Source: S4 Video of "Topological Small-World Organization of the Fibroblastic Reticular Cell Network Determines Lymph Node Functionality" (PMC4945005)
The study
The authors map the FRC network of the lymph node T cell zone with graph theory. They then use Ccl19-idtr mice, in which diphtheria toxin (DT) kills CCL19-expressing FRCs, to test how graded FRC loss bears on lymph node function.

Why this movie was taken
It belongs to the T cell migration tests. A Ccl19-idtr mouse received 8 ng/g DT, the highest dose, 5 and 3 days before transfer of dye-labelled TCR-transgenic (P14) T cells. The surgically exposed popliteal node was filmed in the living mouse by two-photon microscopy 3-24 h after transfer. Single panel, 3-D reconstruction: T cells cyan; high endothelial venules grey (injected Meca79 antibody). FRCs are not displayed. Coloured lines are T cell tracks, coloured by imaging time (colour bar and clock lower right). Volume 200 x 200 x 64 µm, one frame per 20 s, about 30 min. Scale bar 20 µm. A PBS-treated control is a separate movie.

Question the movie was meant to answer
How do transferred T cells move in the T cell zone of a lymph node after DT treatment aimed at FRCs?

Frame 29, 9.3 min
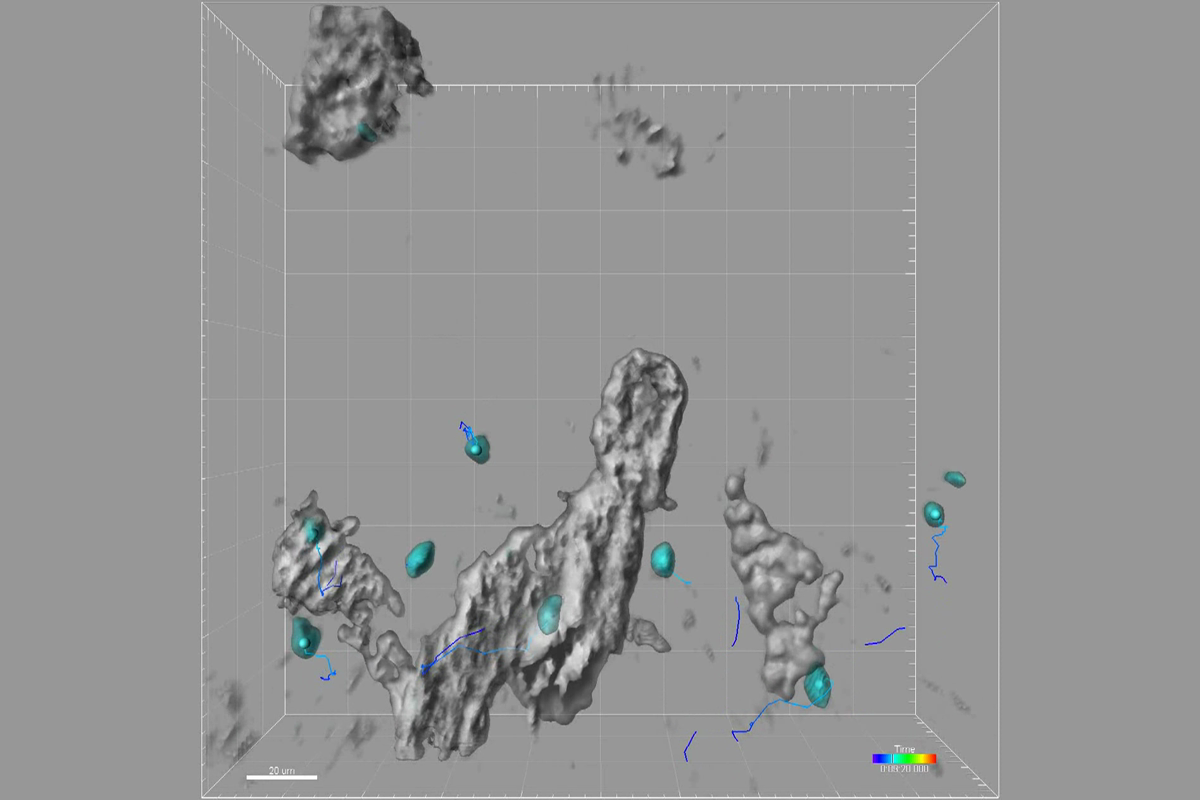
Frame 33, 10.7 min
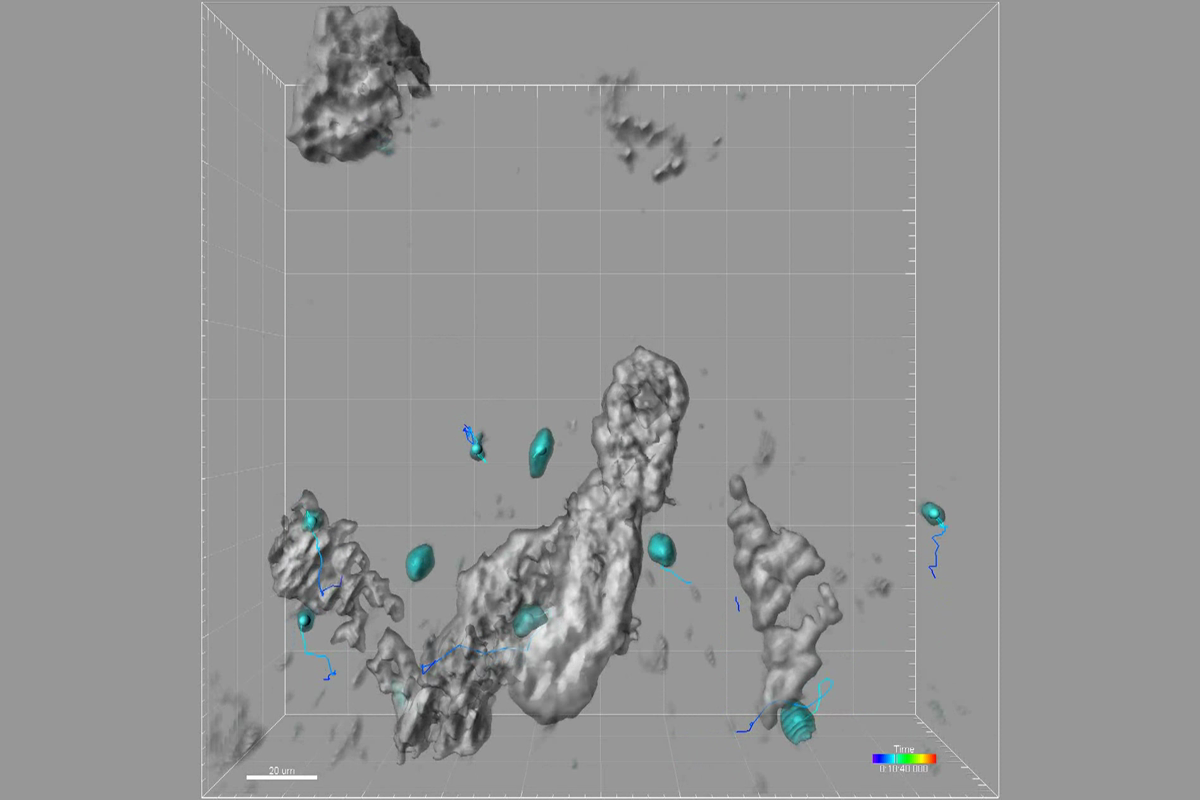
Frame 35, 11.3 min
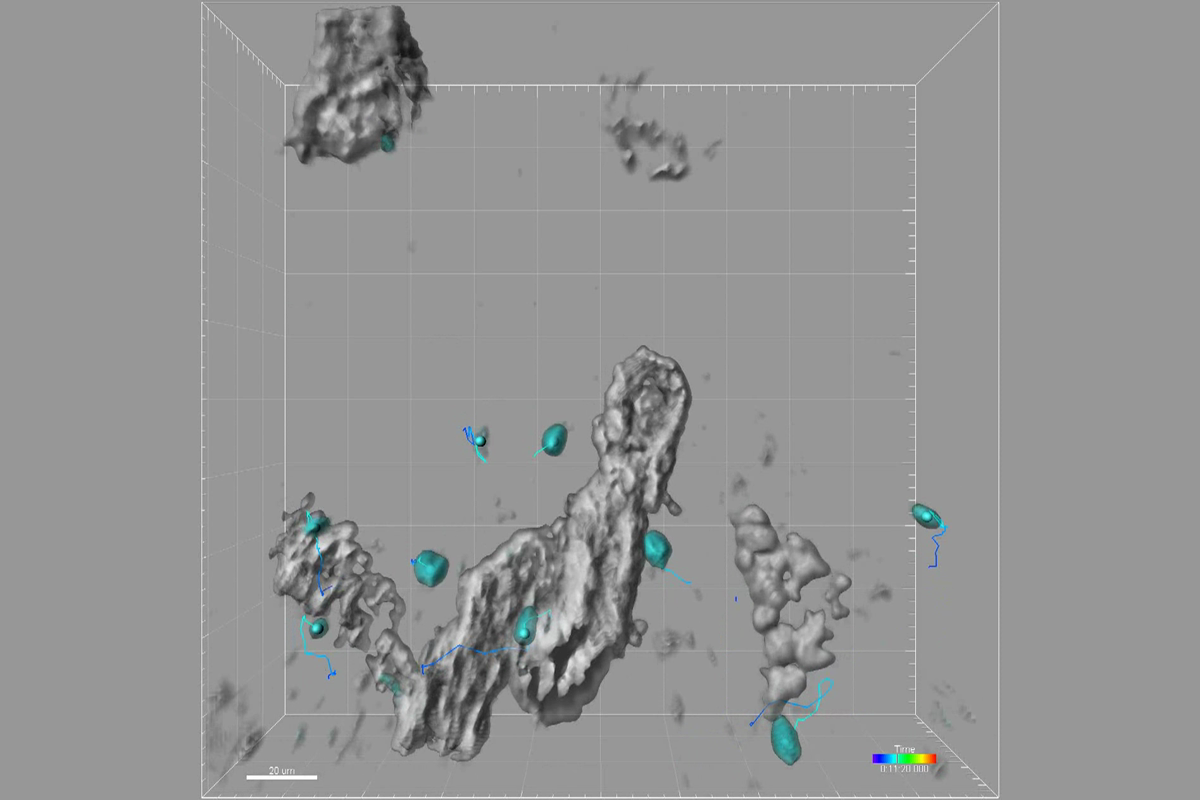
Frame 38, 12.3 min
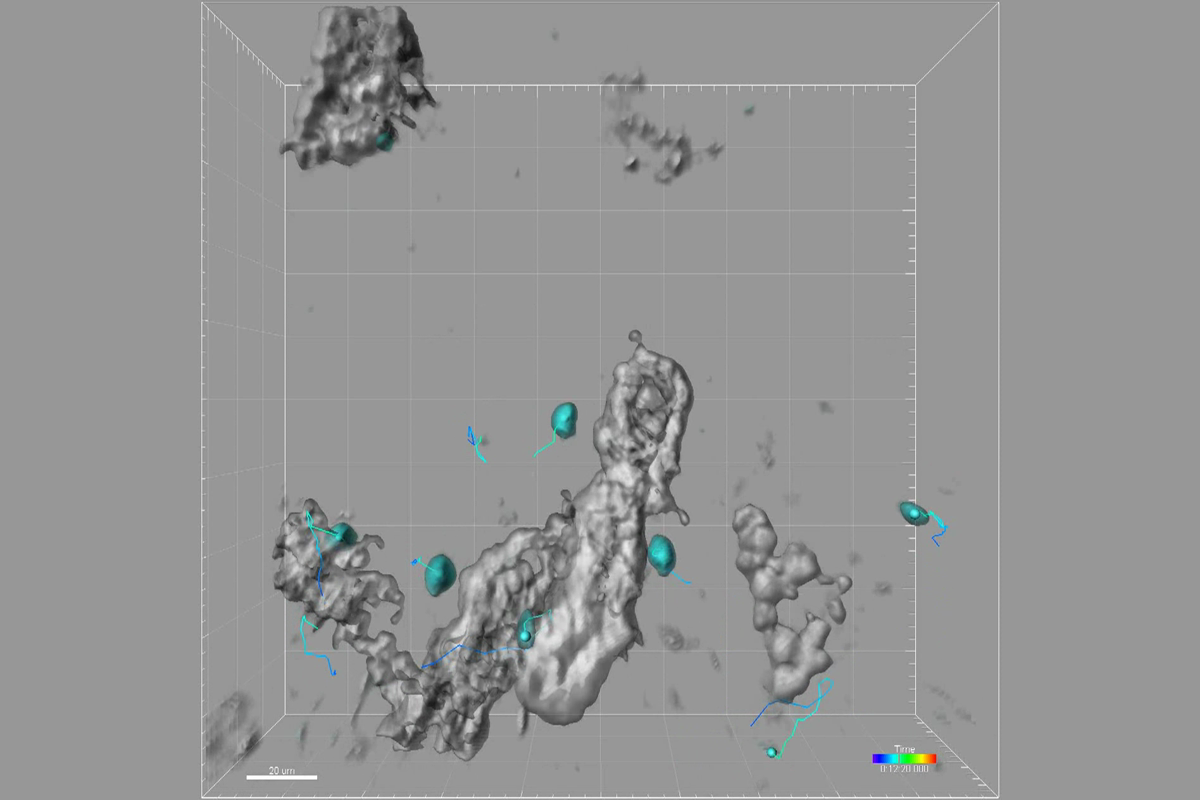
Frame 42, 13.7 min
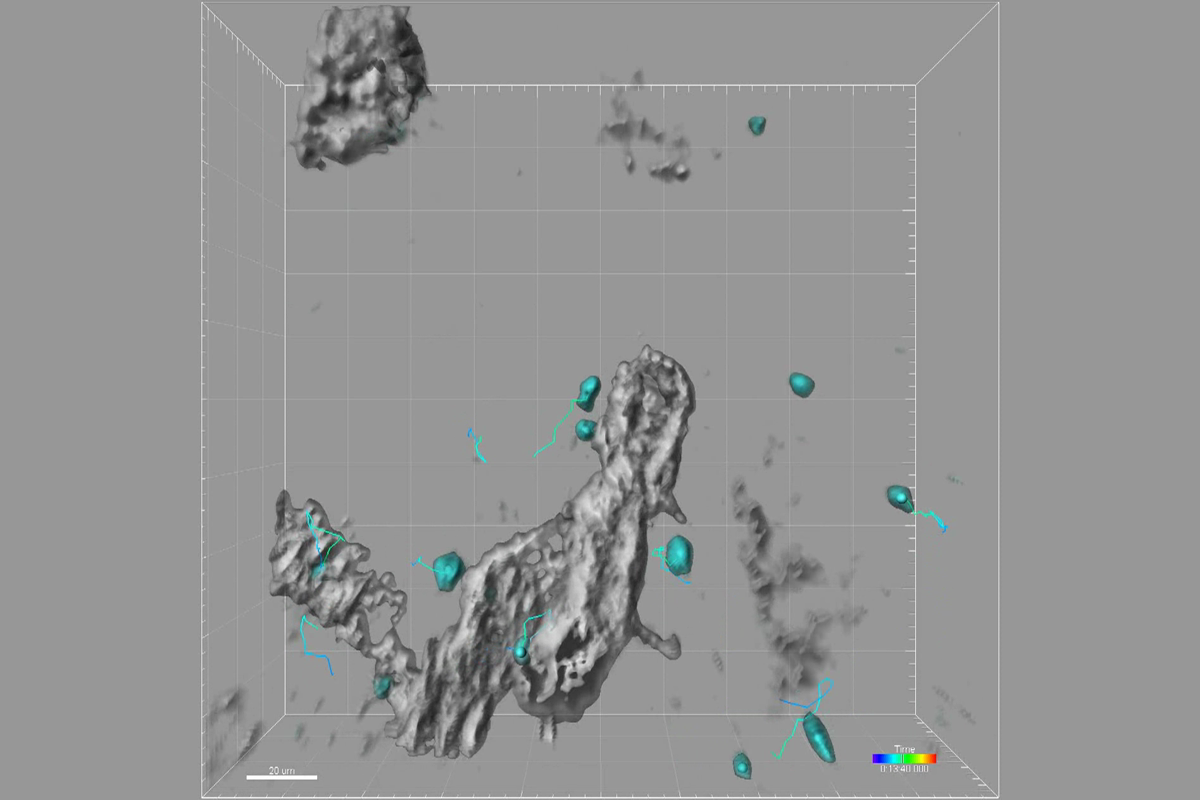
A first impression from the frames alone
T cells keep appearing within the upper-left HEV outline but none is seen crawling into nearby parenchyma. Seen: the notes barely follow this vessel. T cell bodies show within or at the edge of its Meca79 surface from about 9 min, at 12-13, 16-21 and 24-29.7 min. Two are visible together at about 25.3 min. They shift and fade, but in the sampled frames none makes a run out into the tissue beside it. Known: T cells can dwell in the HEV wall or in perivascular pockets before release into parenchyma. Inference: these cells may be held in the wall, lumen or perivascular sheath because the exit route or chemokine outside is damaged after DT. Cells merely above or behind the vessel would look the same.

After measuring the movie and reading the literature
T cells lingering on a lymph node vessel
A few T cells linger and crawl on one blood vessel of a toxin-treated lymph node, but one moved off it early on, others came up to it from the tissue, and a T cell lingers just as long on a vessel of the untreated node, so this movie does not show that their way out is blocked.

The test that would decide this, placing each T cell in the lumen, wall or sheath, cannot be run: the movie is a rendered projection with no wall-layer label. What can be asked is whether cells linger, move, leave and arrive.

They linger. From frame 28 to 90 a body lies inside the upper-left outline in 49 of 63 frames, with two or more on or near it in 16. No long outward run is seen in those frames; one excursion of 2-3 um at frame 52 comes back. So that part of the observation stands.

The closed compartment does not. Just before the window, at frames 1-9, one cell with a drawn track moves off the right edge and stops 5-8 um away. Two bodies come in from outside, at frames 1-3 and 71-80. Some cells seen on the vessel therefore need not have come out of it.

Nor are cells parked. The two that could be linked by hand crawl 7-10 um/min in projection, yet end only 8-10 um from their start. That fits patrolling along a wall, and also fits confinement.

Normal behaviour covers this. In intact popliteal nodes T cells spend 21 +/- 18 min crawling between endothelium and reticular sheath before leaving at few sites. In the PBS movie one full-bodied cell sits on the right-hand venule for about 15 min, and some body is inside that outline in 90 of 90 frames.

Evidence against my reading must be stated. At that one PBS vessel at least three cells leave along drawn tracks, against none in 63 frames here. PBS tissue holds about five times as many cells per area, so the comparison has little power, but it leans toward the first reader. In an earlier pass I counted four fixed PBS spots; a mask check put three off the vessel, and the fourth is pale and may not be a cell.

The paper plots speed, arrest, motility, meandering and cell number. Its Methods leave out T cells attached to HEVs, the probable reason tracks barely follow this vessel. It also notes that podoplanin around HEVs partly survives the toxin.

Seen: lingering, crawling, one departure, two arrivals, at one vessel in one DT movie. Untested: wall layer, cause, and any role of FRC loss. Trapping is not supported, and slower release is not excluded. Raw stacks with endothelial and sheath labels from several mice per dose would be needed.

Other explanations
Hindered release after FRC loss (first reader), about 12%. For: 0 departures in 63 frames against at least 3 in PBS; low net displacement; DT at this dose removes T zone FRCs (Fig 5A empty at 8 ng/g). Against: the early departure; lingering in PBS; PDPN in and around HEVs partly maintained (S1 Fig). Cause untested.
Mainly projection, cells passing in front of the vessel, about 20% as the main cause. For: one fixed view, inbound bodies show some did not come from the vessel. Against: bodies follow the right edge for many frames.
Display artefact as main cause, about 3%: bodies fade and the grey surface flickers, which breaks up sightings but does not create them.
Sparse track record: Methods exclude T cells attached to HEVs from the analysis. A probable reason the tracks barely follow this vessel; whether displayed tracks were filtered likewise is not stated.

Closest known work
PMC9715433 (opened by passages): T cells in normal popliteal nodes crawl for about 21 min between HEV endothelium and FRC sheath and cross the sheath at few hot spots. Same: T cells moving along an HEV for many minutes without exit. Differs: intact FRCs, labelled wall layers, 3-D classification. Left as new here: nothing shown; only the untested question of release when FRCs are ablated. That paper cites Boscacci et al for 'perivascular trapping around HEVs' (not opened). PMC4755752 (abstract only): FRC-derived LPA and parenchymal motility. PMC4945005: the source (opened). Searches 20, 24 and 26 showed no paper on HEV release after CCL19+ FRC ablation.

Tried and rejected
A static 'body' near (406,118), frames 10-26, was leftover track line and discarded. The first density count used unequal physical size cuts and was replaced. Of four PBS persistent positions measured in a check, a mask check put three off the HEV (mask fraction 0.00, 0.07, 0.00), so only the 62-frame one is kept. Positive control: departures into tissue are visible by the same viewing in PBS. The DT/PBS HEV-to-tissue density ratio depends on threshold for DT (HEV 1.26 to 3.50). Not possible: orthogonal slices, wall-layer classification, per-cell release rate.

